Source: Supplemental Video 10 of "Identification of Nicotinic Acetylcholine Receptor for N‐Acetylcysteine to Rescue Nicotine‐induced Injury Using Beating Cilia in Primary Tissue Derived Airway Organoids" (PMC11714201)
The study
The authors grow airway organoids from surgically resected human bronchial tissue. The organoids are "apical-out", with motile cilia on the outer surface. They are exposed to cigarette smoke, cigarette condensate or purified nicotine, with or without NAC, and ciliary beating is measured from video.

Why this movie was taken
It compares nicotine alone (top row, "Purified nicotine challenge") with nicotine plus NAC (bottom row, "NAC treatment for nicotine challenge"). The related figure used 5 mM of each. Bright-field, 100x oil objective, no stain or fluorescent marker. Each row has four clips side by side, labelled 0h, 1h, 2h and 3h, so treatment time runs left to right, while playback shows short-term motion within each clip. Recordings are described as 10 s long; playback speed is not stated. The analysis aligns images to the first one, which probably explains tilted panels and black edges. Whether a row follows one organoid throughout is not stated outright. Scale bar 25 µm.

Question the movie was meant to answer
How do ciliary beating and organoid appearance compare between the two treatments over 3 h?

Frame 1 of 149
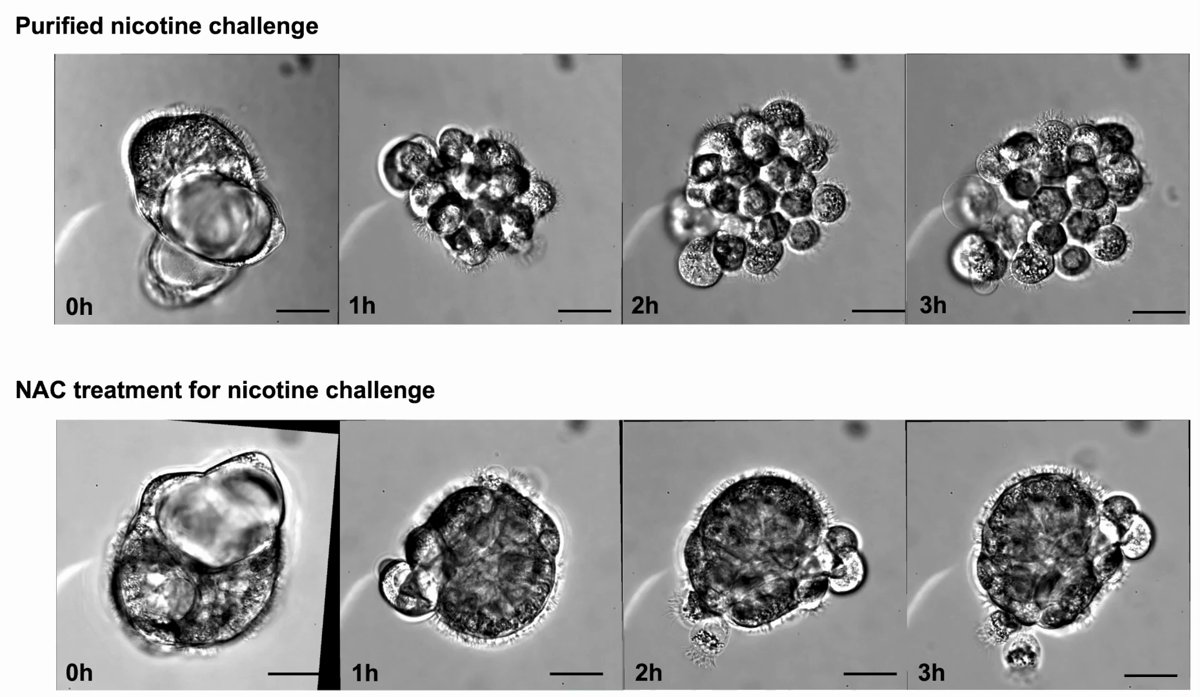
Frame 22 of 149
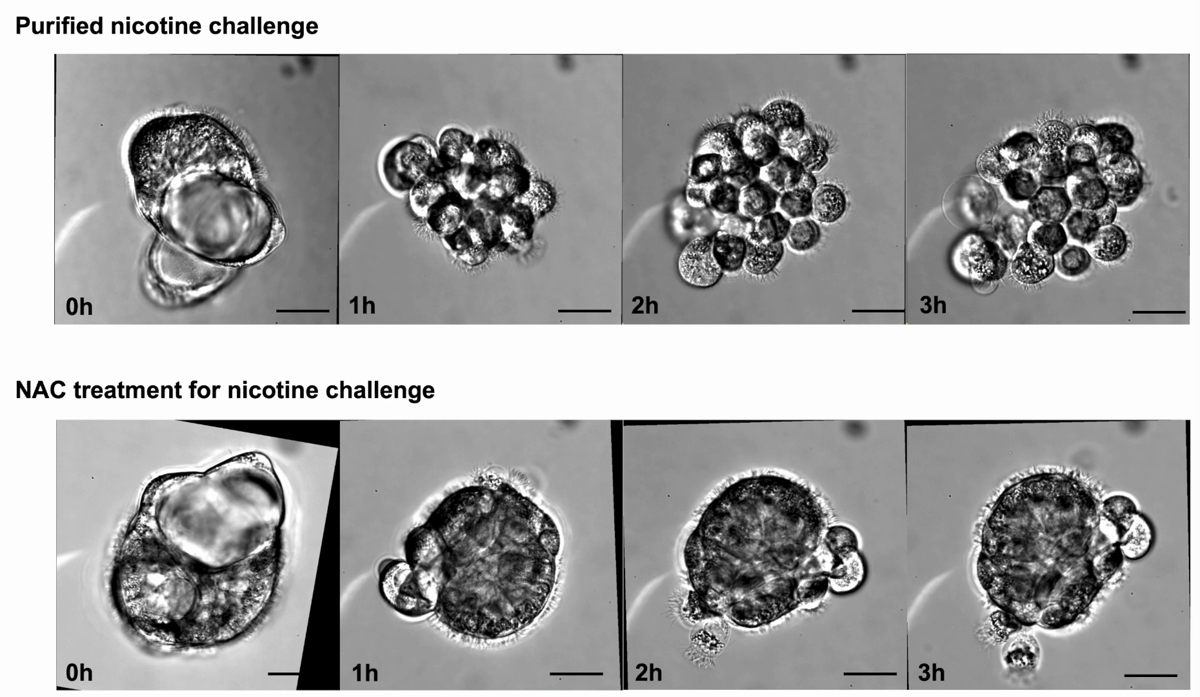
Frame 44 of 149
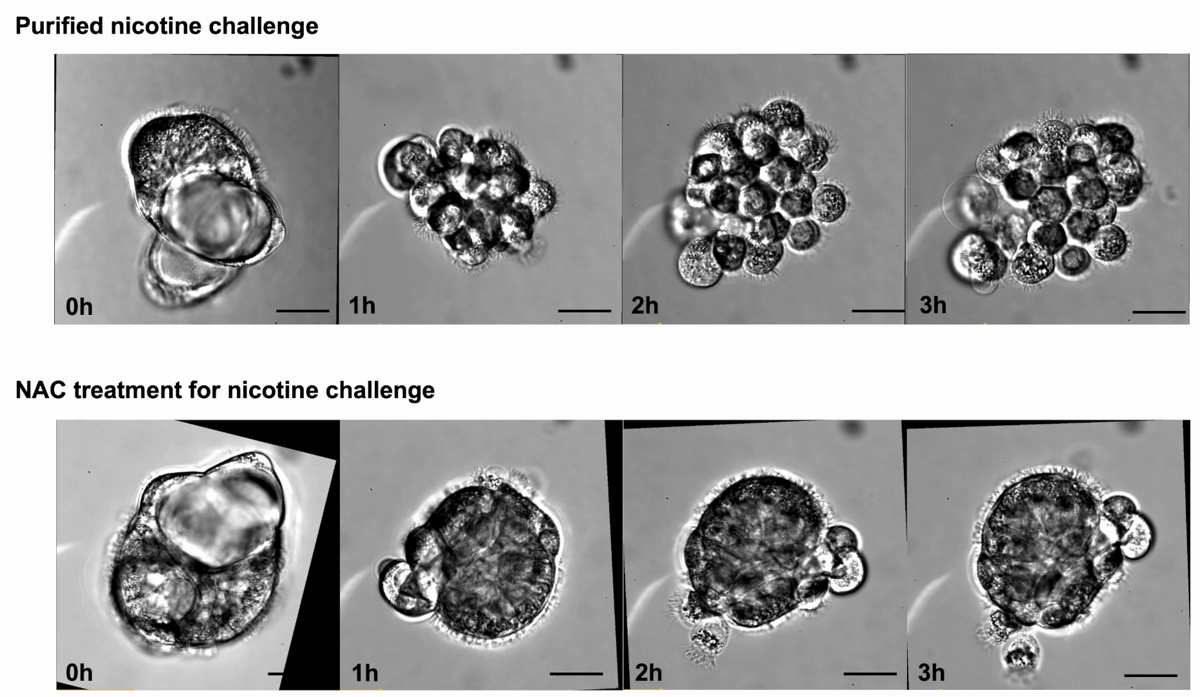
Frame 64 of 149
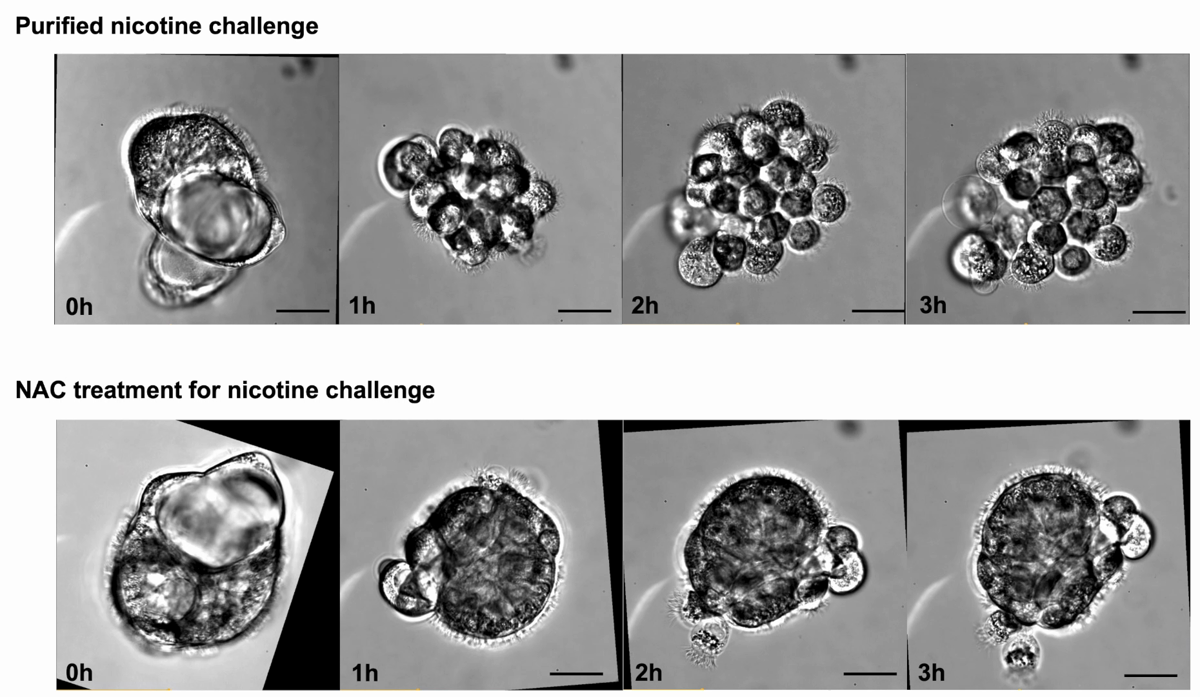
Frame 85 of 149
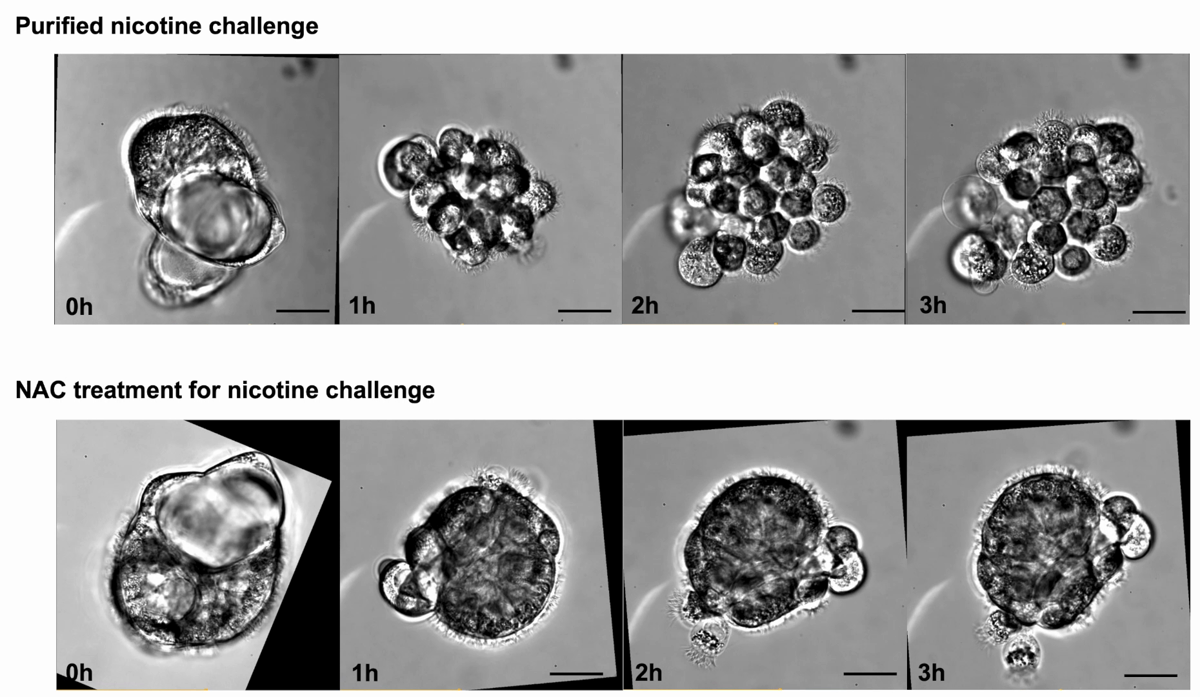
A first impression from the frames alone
Equimolar NAC may protect by protonating nicotine and limiting its entry into cells. The frames show near-complete preservation of the sheet and its fringe with NAC, against rounding, granularity and swelling without it. Nicotine is a weak base (amine pKa near 8) that crosses membranes mainly uncharged and can be trapped in acidic compartments. NAC is a carboxylic acid, and the related figure used 5 mM of each. Without enough buffer, NAC could both lower pH and cut the permeant fraction of nicotine. This would give rescue without antioxidant chemistry, and trapping of a weak base could contribute to the granular, swollen cells. The mechanism is inference; the movie does not test it.

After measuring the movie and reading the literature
Does NAC block nicotine simply by neutralising it?
In the one organoid shown per arm, NAC kept the ciliated sheet whole and beating while nicotine alone broke it into rounded, still cells; whether NAC did this as a plain acid neutralising basic nicotine was not tested by the movie or, as far as I found, by the paper, and calculation predicts only a small effect in well-gassed medium.

The tests this idea needs (medium pH, neutralised NAC, a thiol-free acid) cannot be run from movies, and I found none in the paper. The mechanism is therefore untested.

What is seen is real but narrow: 1 organoid per arm. Under nicotine alone a smooth organoid at 0h is a cluster of rounded, granular, ciliated cells from 1h. Beating pixels fall from 2.6% to 0.96%, 0.12% and 0.00%; with NAC they run 5.6%, 13.8%, 12.4%, 17.7%, part of which is residual rotation. Swelling is not established. The beating difference is plotted with n = 6; the rounding is not described in the text I read.

The proposed cause is that NAC, as an acid, keeps nicotine charged and outside cells. Calculation can bound this, assuming free-base nicotine and unneutralised NAC. Organoids were treated in RPMI with serum. At constant 5% CO2, NAC lowers uncharged nicotine only from 1.12 to 0.97 mM; in degassed medium hardly at all; before gas re-equilibrates, 3.4-fold. The idea is weak for equilibrated medium and possible as a transient. Nicotine's vacuolating threshold is near this dose in CHO cells, but preventing vacuoles there did not significantly change cytotoxicity, and nicotine leaves acidic vesicles rapidly. Both count against trapping as the cause of injury.

The authors' binding account has its own difficulty: their KD leaves 1.05 mM nicotine free at 5 mM each, still saturating receptors with their affinities. The adiphenine experiment starts from arrested cilia.

Acid-base effects should be larger in the mechanism assays, which used unbuffered saline or water. In saline, calculated pH is 9.64 for nicotine, 2.84 for NAC, 5.75 for both. In 4 of 4 NAC-containing conditions the ROS-dye signal ranks with calculated pH, and DCF fluorescence is known to fall in acid (established knowledge). But the three NAC-only points also fit a dose-dependent antioxidant, nicotine-only points show no pH trend, and intracellular pH is unknown. I put confounding at about 60%. My proton-transfer simulation does not reproduce the ITC curve, which counts against a simple acid-base account there.

Verdict: observation mostly right, cause undecided; a material acid-base contribution to the rescue is about 20% likely. Chemistry and lysosomotropism are known; only the application to NAC rescue is new, and it is a hypothesis. Decisive: pH in both arms over 3h under gas control, NAC at pH 7.4, N-acetylalanine.

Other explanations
1. NAC binds and sequesters nicotine (authors' account). For: ITC and UV-Vis (a check legends). Against: their KD of 278 uM leaves 1.05 mM nicotine free at 5+5 mM, predicting 99.5% occupancy of alpha5 and 96% of alpha7 with their own KDs, and the assays were in unbuffered water. About 10% as a sufficient cause.
2. Thiol, antioxidant or other cytoprotective action. For: NAC also protects against gaseous smoke (text) and condensate. Against: Figure 9 shows no ROS rise with nicotine and no fall when NAC is added to nicotine. That assay may be pH-confounded, and its positive control is not above the healthy control. About 40%.
3. Acid-base neutralisation, either less uncharged nicotine or less alkaline stress. About 20%, perhaps transient or partial. Against alkaline stress: isolated mouse cilia beat faster from pH 7 to 8 (search opening only).
4. Organoid-to-organoid variation. Below 5% for beating (n = 6); cannot be excluded for morphology (n = 1 per arm).
5. Unresolved or mixed: about 25%.
Receptor block or stopped cilia as the cause of cell rounding: 1 of 1 organoid in 10 mM adiphenine stopped beating by 1h with its sheet largely intact, which argues against it. But it was in saline, and the saline-only organoid was knobbly at 2h.

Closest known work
Nearest, opened at passages: PMC6900147. Nicotine above about 4 mM causes vacuoles in CHO cells, with weak-base accumulation in acidic compartments as the proposed cause; agents raising luminal pH suppressed vacuoles and micronuclei but did not significantly change cytotoxicity. Same: dose and weak-base idea. Differs: 24h, no NAC, no cilia, organelle rather than medium pH. The unchanged cytotoxicity counts against vacuolar trapping as the cause of injury.
Also opened at passages: PMC5546804. Nicotine accumulates in acidic vesicles but exits rapidly, which weakens 'trapping'.
Not opened, search openings only: PMC13634462 (NAC acidity complicates biofilm work), PMC11943870 and PMC10310785 (nicotine salts and protonating acids), PMC11312401 (pH and cilia).
Left as new: only the untested application of this known chemistry to NAC rescue in organoids, and a calculated critique of this paper's unbuffered assays. The literature search was limited.

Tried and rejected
ITC as simple proton transfer: simulated 0.1 mM nicotine with 1 mM NAC in water steps sharply at 1:1, or slightly earlier and softer with dissolved CO2. The published curve declines gradually, with no step, and is still about -1.9 kcal/mol at ratio 1.9. Result against the acid-base reading.
NAC tolerance as a test: 10 mM NAC kept cilia beating for 9h in 1 of 1 organoid (Video 9, 2.3% active pixels against 2.0% without NAC). Buffered medium would allow that, so it does not discriminate.
Area as swelling: masks unreliable.
Condensate movie as a pH test: at 9h active pixels were 8.6% at 5 mM NAC, 0.03% at 0.05 mM and 0.03% at 0 mM. Condensate is chemically mixed and moving debris inflates the 5 mM values.

